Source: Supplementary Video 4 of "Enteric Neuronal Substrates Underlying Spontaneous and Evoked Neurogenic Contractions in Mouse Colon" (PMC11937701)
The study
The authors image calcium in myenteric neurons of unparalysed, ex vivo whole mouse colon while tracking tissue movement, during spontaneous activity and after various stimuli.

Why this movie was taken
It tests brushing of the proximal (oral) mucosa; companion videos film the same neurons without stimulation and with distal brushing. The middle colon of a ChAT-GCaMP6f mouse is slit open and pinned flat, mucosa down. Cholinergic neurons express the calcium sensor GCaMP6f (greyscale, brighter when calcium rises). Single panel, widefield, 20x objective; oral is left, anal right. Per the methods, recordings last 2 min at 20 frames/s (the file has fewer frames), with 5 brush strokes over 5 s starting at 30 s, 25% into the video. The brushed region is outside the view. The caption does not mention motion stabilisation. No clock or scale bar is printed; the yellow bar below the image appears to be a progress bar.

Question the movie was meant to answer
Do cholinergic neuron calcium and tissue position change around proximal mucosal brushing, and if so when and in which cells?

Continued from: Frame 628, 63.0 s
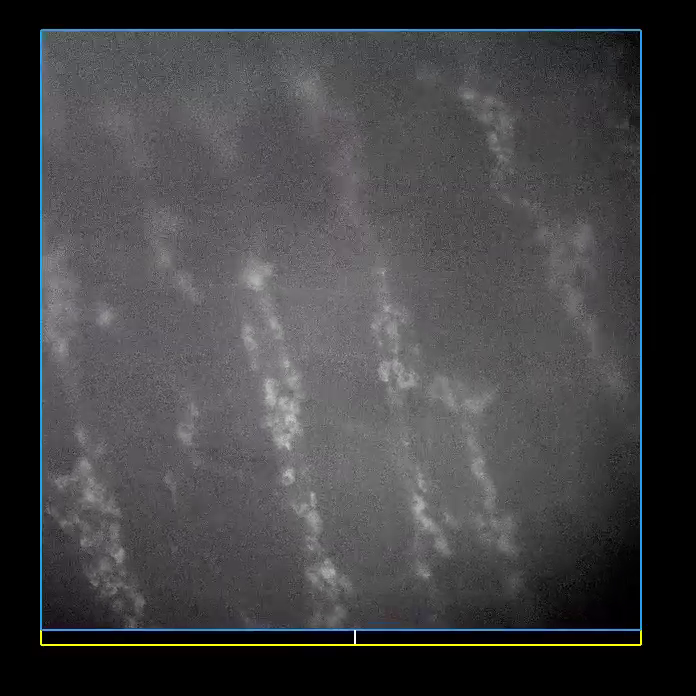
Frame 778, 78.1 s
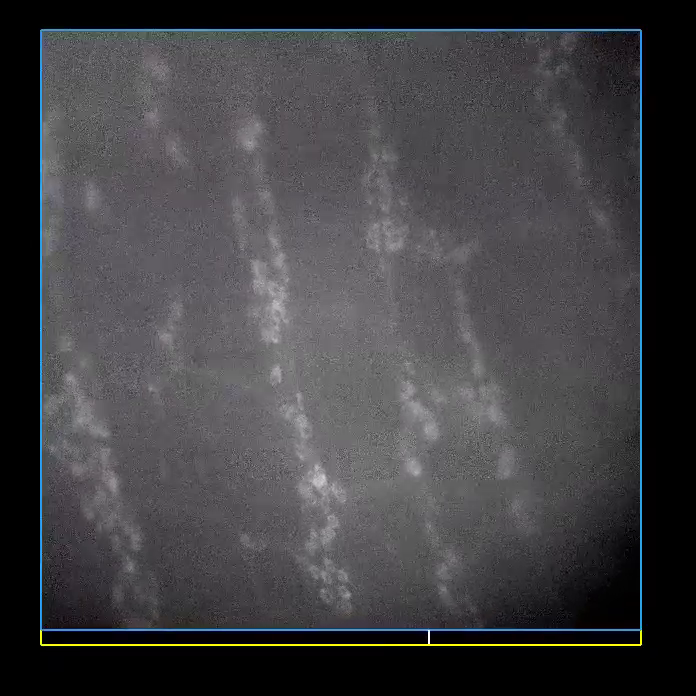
Circular muscle is relaxing and the wall is recoiling around its circumference, while the cholinergic network stays largely quiet. The plexus reverses and moves up the circumference, opposite to its main direction during the contraction. Upper cells travel much farther than lower ones, so their separation grows by roughly 15-20% in the oral, central and adjacent anal ganglia alike. The lengthening comes in pulses, ending near 65, 69.5 and 74 s, with brief re-shortening of about 4-5% after the first two. This spacing is close to the 4 s ripple seen before brushing, so myogenic contractions are probably returning on top of the relaxation. The largest displacement, between 68.0 and 70.6 s, carries the central ganglion almost bodily. Spacing along the gut changes little. This supports the motor complex ending locally, although tilt may exaggerate the stretch.

No group of neurons brightens together. One lower central neuron remains bright, and a cell low in the adjacent anal ganglion grows brighter from about 69 to 75.6 s, then dims. Calcium may rise there, but nearby rings blur, so focus is also plausible. Falling excitatory drive and elastic recoil could explain the lengthening; inhibitory motor neurons, largely invisible here, may assist.

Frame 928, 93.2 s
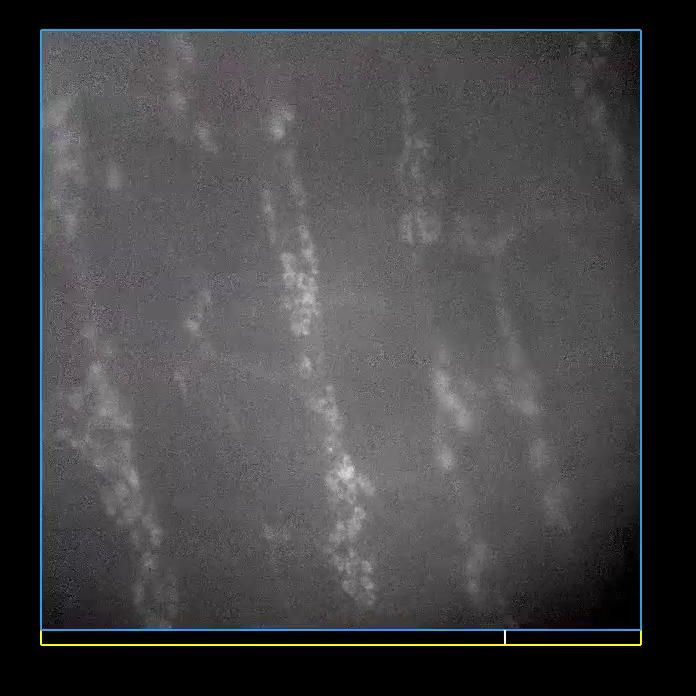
The colon wall continues to relax, now mostly along the gut, while the cholinergic network stays quiet. The plexus drifts slowly toward the anus, fastest before about 81 s, without the abrupt steps seen earlier. Far anal ganglia travel nearly twice as far as oral ones (about three cell bodies against fewer than two), so spacing between ganglia along the gut widens by roughly 3-5%. Circular lengthening is nearly finished: the central ganglion barely stretches, and the oral side lengthens by only about 3-4%. This reverses the oral shift seen around brushing. Longitudinal muscle relaxation or elastic recoil could explain it, though pull from beyond the field or tilt may contribute.

No neuron clearly flares in these samples. The lower central neuron stays bright throughout, so its brightness more likely reflects strong expression or high resting calcium than continued motor firing. Anal neurons soften into blurred bands, which suggests focus loss rather than falling calcium. Without excitatory drive, no new motor complex has started here.

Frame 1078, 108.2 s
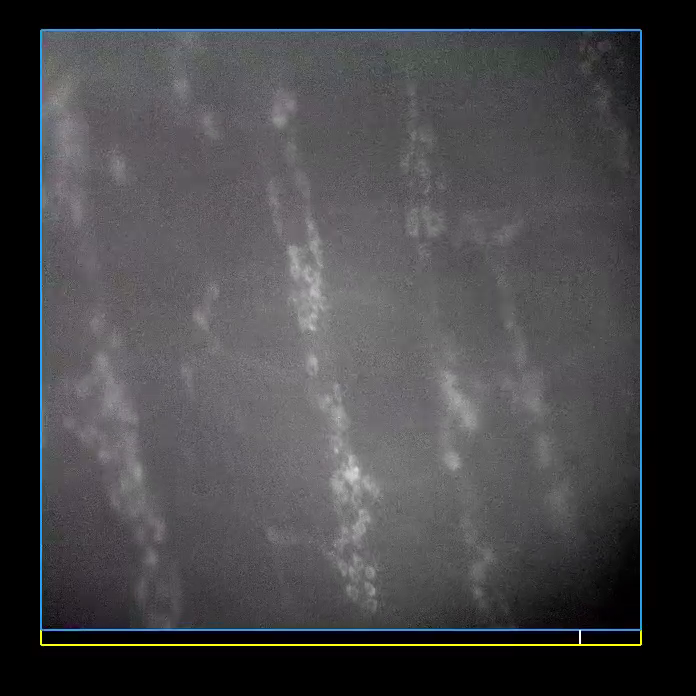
The colon appears to have returned to a quiet state much like the one before brushing: small movements continue without a coordinated cholinergic volley. The plexus swings around the circumference about every 4 s, the same period as before brushing, by a little over one cell body on the oral side, somewhat less centrally and about half a cell body anally. Each ganglion lengthens and shortens by about 1-2% in step. Since no neurons brighten with it, myogenic ripples paced by interstitial cells of Cajal are a reasonable explanation; the regular period makes irregular bath movement less likely, though pull from elsewhere could also contribute.

Relaxation is nearly complete. The plexus creeps anally by about half a cell body, and the central ganglion lengthens only about 3-4%, mainly as its upper end moves away; slight tilt could contribute.

The lower central neuron stays bright, again favouring a stable cell property over a transient response. Oral neurons blur while rings sharpen in the lower central and upper anal ganglia, so focus rather than calcium explains those changes.

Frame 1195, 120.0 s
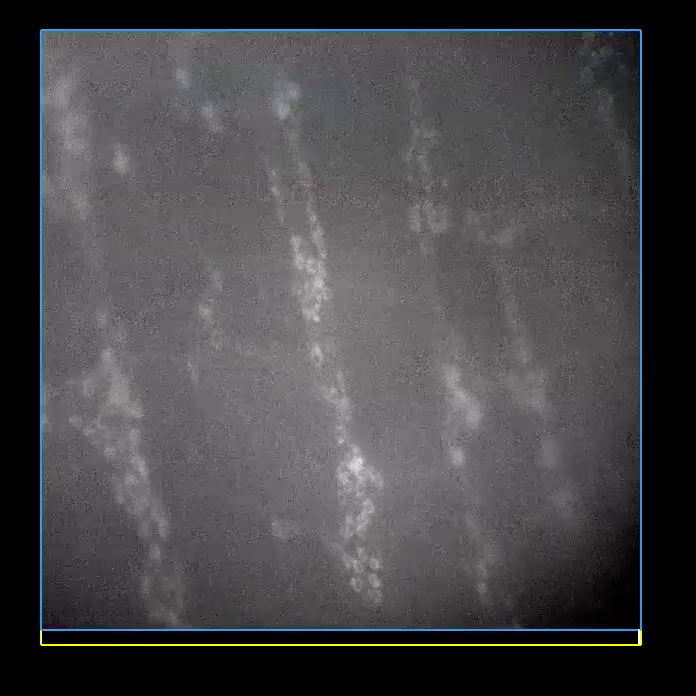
The colon ends the recording with its muscle still rippling while the cholinergic network stays quiet. The plexus swings around the circumference up at 110.2 s, down at 112.2 s, up at 114.2 s, down at 116.1 s and up again by 118.0 s, a cycle of about 4.1 s. That matches the period before brushing, and the rate of about 15 per minute at which submucosal interstitial cells of Cajal fire and pace muscle in mouse colon (PMC7806270), strengthening the earlier interpretation over irregular bath movement. The oral and central ganglia swing by about one cell body, roughly three times as far as the anal ones. Each ganglion lengthens and shortens by only 1-2% in step with the swing and shows no further net lengthening, so relaxation looks complete locally.

No neuron flares in step with the swings. The lower central neuron stays bright, and the clearer oral rings at 120.0 s probably reflect focus.

Overall, sparse firing around brushing preceded one motor complex, with selective, changing recruitment and then relaxation. The timing permits a descending response, but one trial cannot exclude a spontaneous event.

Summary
Myenteric cholinergic neurons excite the colon's muscle, while contraction moves and may stretch the same neurons. Until about 26 s the network was near rest and the wall only rippled, about every 4 s. Single neurons fired from about 26.5 s; from 30.5 to 34 s a wider group in several ganglia showed probable calcium transients, then the wall shifted orally until about 40.5 s, with one brief circumferential swing and shortening near 36 s. From about 42 s many neurons fired together, probably a colonic motor complex. From 43 s the wall was carried around its circumference and shortened along it in steps; the upper half of the central ganglion was about 18% shorter than at rest at 50.4 s, about 25% shorter at 57.9 s and about 22% shorter at 63.0 s, after relaxation had begun. Active neurons changed during the burst, and most quieted by about 56-58 s. The wall lengthened from about 59.5 s, mostly circumferentially until 78 s, then along the gut. By 120.0 s the plexus was almost back at its starting position and length, rippling again without visible neuronal volleys.

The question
Largely yes for timing, less so for cause. Selected cells just oral to, within and anal to the central ganglion brighten at 30.5-32 s, fading by about 34 s, and the oral shift follows from 34.3 s. In the companion movie with distal brushing the same neurons show no rise at this time, so this early response is probably a descending reflex to proximal brushing, although a few cells fired before 30 s and brush onset is unmarked. The larger response starts about 42 s and is obvious at 44.0 s. The 50.4 s frame shows bright oral and central neurons beside dimmer neighbours in a shortened wall; 63.0 and 120.0 s show activity fading and the wall recovering. The burst also begins about 43 s in the distal-brush movie, consistent with both being evoked, but a similar burst occurs unstimulated, so one trial cannot settle this. Focus and tilt limit which cells can be scored, and inhibitory neurons are largely invisible.

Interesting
1. Active neurons turn over: lower oral neurons join at about 46 s, the central round neuron fades from 49.6 s while a cell at the ganglion's upper end lights up, and the chain fades gradually between 51 and 55 s. Motor drive may rotate among neurons. Confidence is moderate, because focus varies. Test with a calcium-insensitive reference label, motion-corrected traces and subtype labelling.

2. Movement precedes the burst: the wall shifts orally from 34.3 s, shortens briefly near 36 s, and is slightly stretched at 42.7 s, just before ganglia shorten by about 8% by 44.0 s. A similar oral shift precedes the unstimulated contraction in the companion movie, so it is probably part of the motor programme rather than brush pull. Stretch could recruit mechanosensitive neurons, which is a guess. Test by imaging with muscle paralysed, then applying matching stretch.

3. Contraction outlasts the visible firing: the wall keeps shortening until about 58-59 s, some 3 s after the brightest neurons have faded, and then lengthens in pulses about 4 s apart as ripples return. Lingering muscle tension or noncholinergic drive could explain the lag. Confidence is moderate. Test with simultaneous muscle calcium imaging and force sensors on both axes, with and without nitric oxide synthase blockade.

